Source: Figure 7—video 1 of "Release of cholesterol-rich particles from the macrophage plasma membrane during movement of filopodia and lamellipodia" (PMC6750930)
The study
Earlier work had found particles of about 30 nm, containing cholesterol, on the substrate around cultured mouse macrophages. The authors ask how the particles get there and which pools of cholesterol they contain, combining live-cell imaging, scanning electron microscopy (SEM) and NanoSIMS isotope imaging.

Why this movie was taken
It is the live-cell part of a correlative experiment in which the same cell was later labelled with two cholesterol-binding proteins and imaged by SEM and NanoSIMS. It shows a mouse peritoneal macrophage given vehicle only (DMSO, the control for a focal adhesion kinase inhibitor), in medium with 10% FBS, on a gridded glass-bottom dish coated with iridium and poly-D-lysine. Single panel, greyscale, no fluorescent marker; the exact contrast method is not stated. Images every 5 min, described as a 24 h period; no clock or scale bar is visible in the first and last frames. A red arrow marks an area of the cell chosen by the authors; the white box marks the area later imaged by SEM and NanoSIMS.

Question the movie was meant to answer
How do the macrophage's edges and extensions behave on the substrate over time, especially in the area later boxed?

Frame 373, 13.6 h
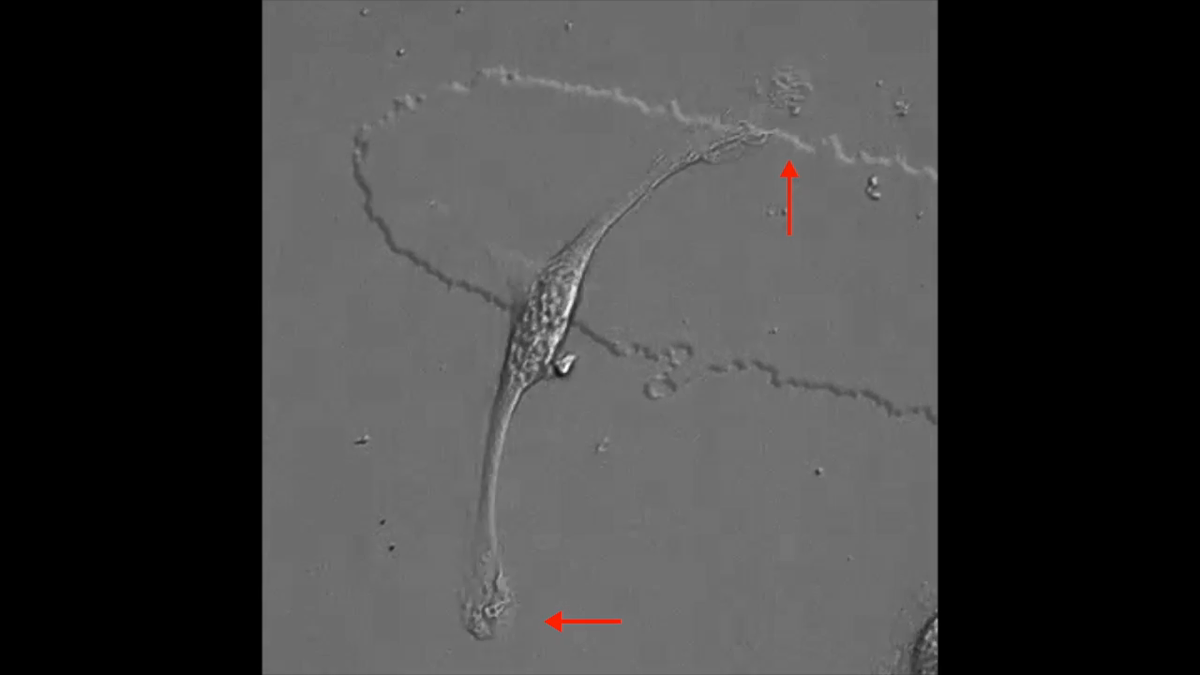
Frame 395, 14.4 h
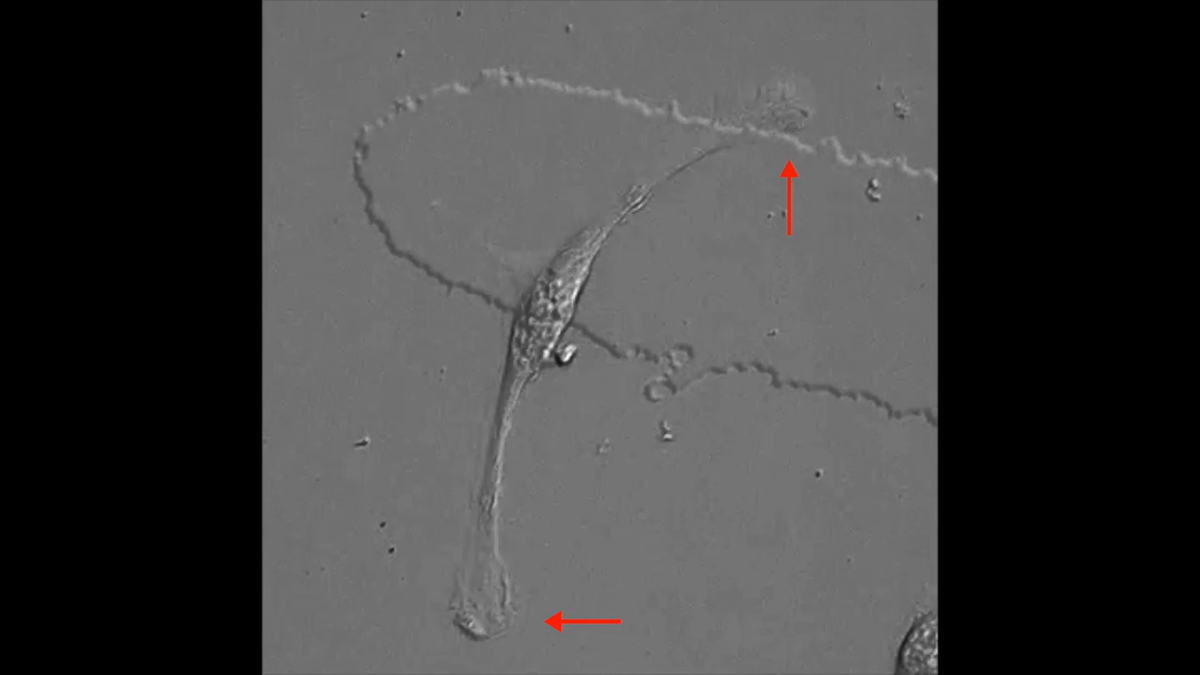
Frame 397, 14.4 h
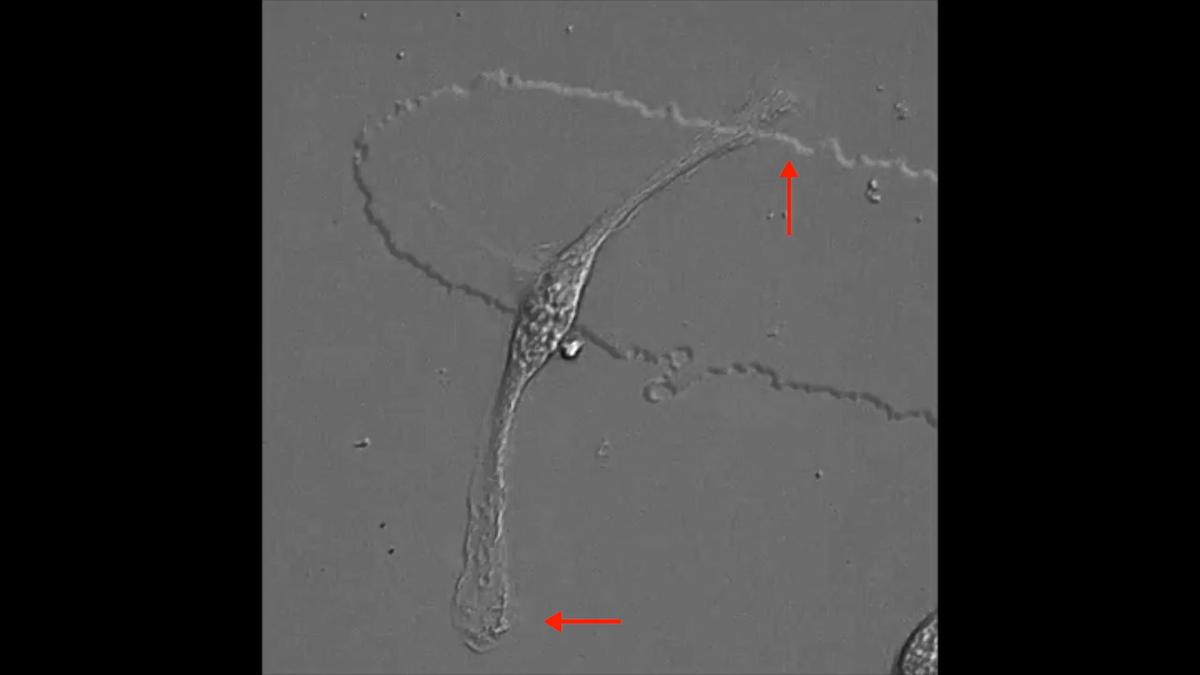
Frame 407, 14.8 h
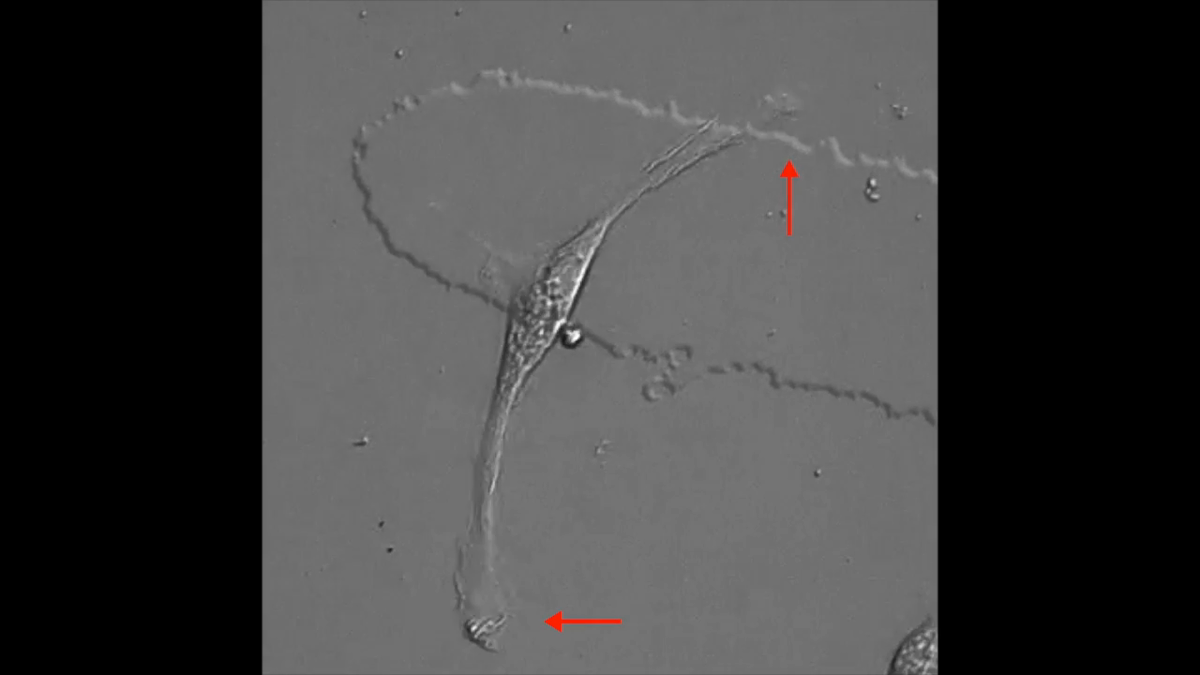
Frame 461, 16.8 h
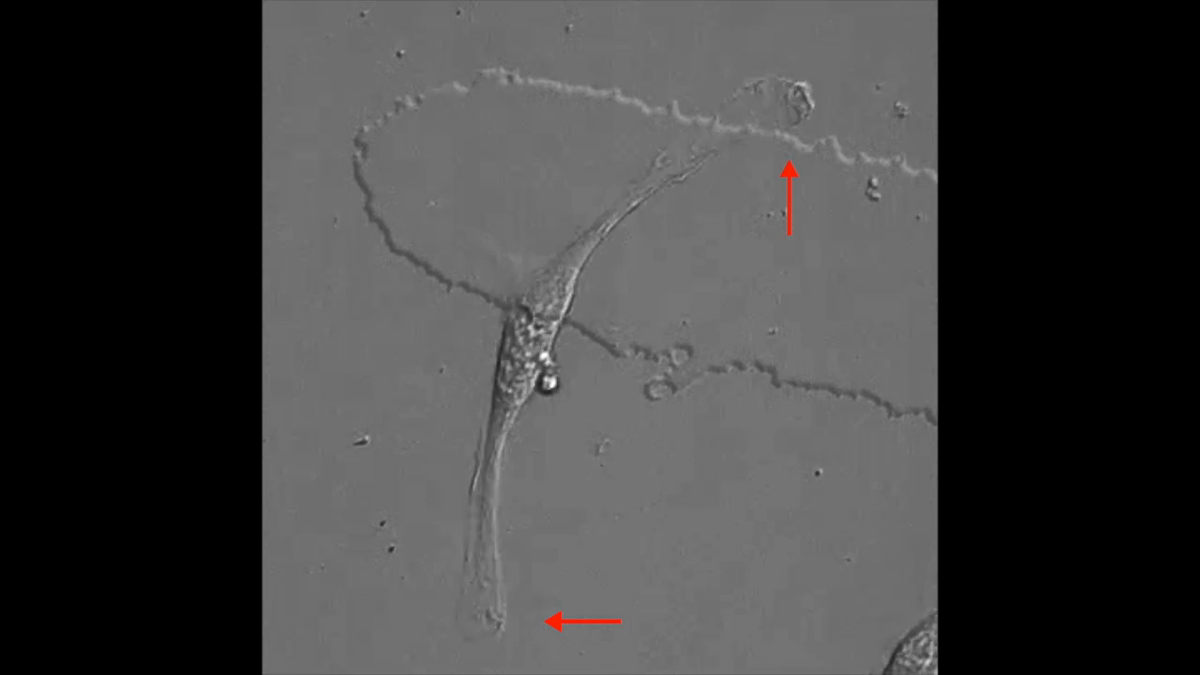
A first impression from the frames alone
The boxed ground carries an age gradient: the outermost strip appears to have been abandoned hours before fixation. Seen: at 10.5-10.9 h the far ruffled lobe reaches further out than at 19-24 h, when the patch sits closer to the body and, around 18.5-19.9 h, shifted toward the cell's convex side. The box encloses both the patch and ground beyond it. Small image drift is present but looks smaller than the shift. Inference: the box includes continually revisited ground, ground last covered many hours earlier and ground never visibly covered. This gives an internal test: deposition by withdrawing edges predicts particles where cell edges have been, with density following the number of withdrawals; diffusion from the medium predicts no such map.

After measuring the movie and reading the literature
Particle lawn lies mostly on unvisited ground
The far tip of one filmed macrophage draws back during the movie, but when the movie is lined up with the published electron micrograph, about three quarters of the particle carpet beside that tip lies on ground where no cell edge could be detected in the 24 hours, while some ground the tip touched repeatedly is nearly bare.

Two things could not be settled. Nothing was recorded before the first frame, and particles could not be counted. The claims below concern one cell.

Macrophages leave a carpet of about 30-nm particles on the ground, according to the paper invariably where edges were seen to extend and retract. The first reader proposed that the boxed ground carries an age gradient, with particle density following the number of withdrawals.

The inward shift is real but modest. Drift of 6-7 px at 10.5 h exaggerates it. After correction the tip's front falls from x 556 at 10-11 h to 526 at 19-22 h, about 5-6 um, at three thresholds. It is not a steady retreat: the front was already at 528 at 1.5-5 h, and partly returns after 22 h. The outer visited strip was last covered at 1.7 and 12.6 h at two sites.

The paper's SEM of this cell tests the stronger idea. With twelve landmarks aligned within 5 px, the carpet reaches about 90 px (17 um) beyond the furthest detected position of the tip. Detected coverage is 24% of the exposed carpet (21-30% by threshold), and resampling the alignment leaves it at 21-26%. Of 93 carpet sites, 64 had no detected visit. Of 41 sites up-left and off the carpet, 19 had five or more withdrawals and 12 had none. SEM shows only sparse particles there, and the cholesterol-probe image almost no signal. One measurement goes the reader's way: visited carpet ground was withdrawn from more often than visited bare ground (median 17 versus 8).

The best explanation, inferred, is that most of this carpet was laid before recording, when a cell was spread further out. The cell is already elongated at frame 1. In Fig 1-video 1, which starts with round cells, a cell sits early on what looks like the later carpet and then moves off. That supports an old footprint, but also shows no mismatch when recording starts early.

The main rival is a smooth thin sheet invisible to this microscope. Injected edges below about 3 grey levels escape the measurement, so this stays at 0.3. Settling from the medium fits the sharp, lobed outline poorly.

The paper shows the carpet (Figs 7, 8A) without a map of visits. I found no report of the mismatch in three searches. Recording from plating, with higher edge contrast and particle counts on ground of known history, would decide.

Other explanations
(1) Smooth, thin lamellipodia that the live view cannot see, during the movie: about 0.3. The detection test limits the main claim: an injected retreating ridge of 0.5-1 grey level is lost (SD 0.33-0.38 against base 0.31, controls 0.28-0.56), 2 levels only equals the highest control (0.56), and 3-5 levels stand out (0.78-1.25). So only edges of about 3 grey levels or more are excluded. Ruffled foot fringe gives 2.62. Debris inside the lawn stays in place, but its image correlation with the end is moderate (0.68 in the first 3 h; outside debris 0.59 and 0.90). (2) Age gradient with density following withdrawals: about 0.1. For: abandoned strip; more withdrawals on than off lawn. Against: 64 of 93 lawn sites unvisited; 19 of 41 off-lawn sites visited 5 times or more. (3) Excursion during live labelling after the movie: about 0.05; not recorded, but the SEM foot is where the movie ends. (4) Registration or outline error: about 0.03; needs about 90 px, resampling gives under 10. (5) Particles settling from the medium: about 0.02; sharp lobed edges and the paper's latrunculin and blebbistatin results argue against it.

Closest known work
PMC6750930 (source; opened, passages and figures) is the nearest paper and the only one opened. Same: particles are left where edges withdraw; a ring of particles remains when a spread cell shrinks in latrunculin. Left as new: in this one cell, the lawn outline does not match the map of detected edge movement, which the text says it invariably does. PMC11081009 (migrasomes and retraction fibres; abstract opening only): material left behind withdrawn protrusions, different structures, no timing. He et al. 2018, the earlier particle report cited by the source, was not found or opened.

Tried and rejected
First SEM alignment through the figure's live panel was wrong (residuals over 10 px; that panel is a cropped enlargement) and overstated the mismatch; replaced by direct landmarks. First coverage masks were contaminated by the etched line, arrows and box; masked and repeated, though some box residue remains and gives a false maximum of x 597. The thin-sheet injection test partly failed: weak edges are not detectable. Video 2: figure box and scale bars do not give one consistent scale, so no alignment. Fig 1-video 1 was judged by eye only. Checks failed or returned no usable result.

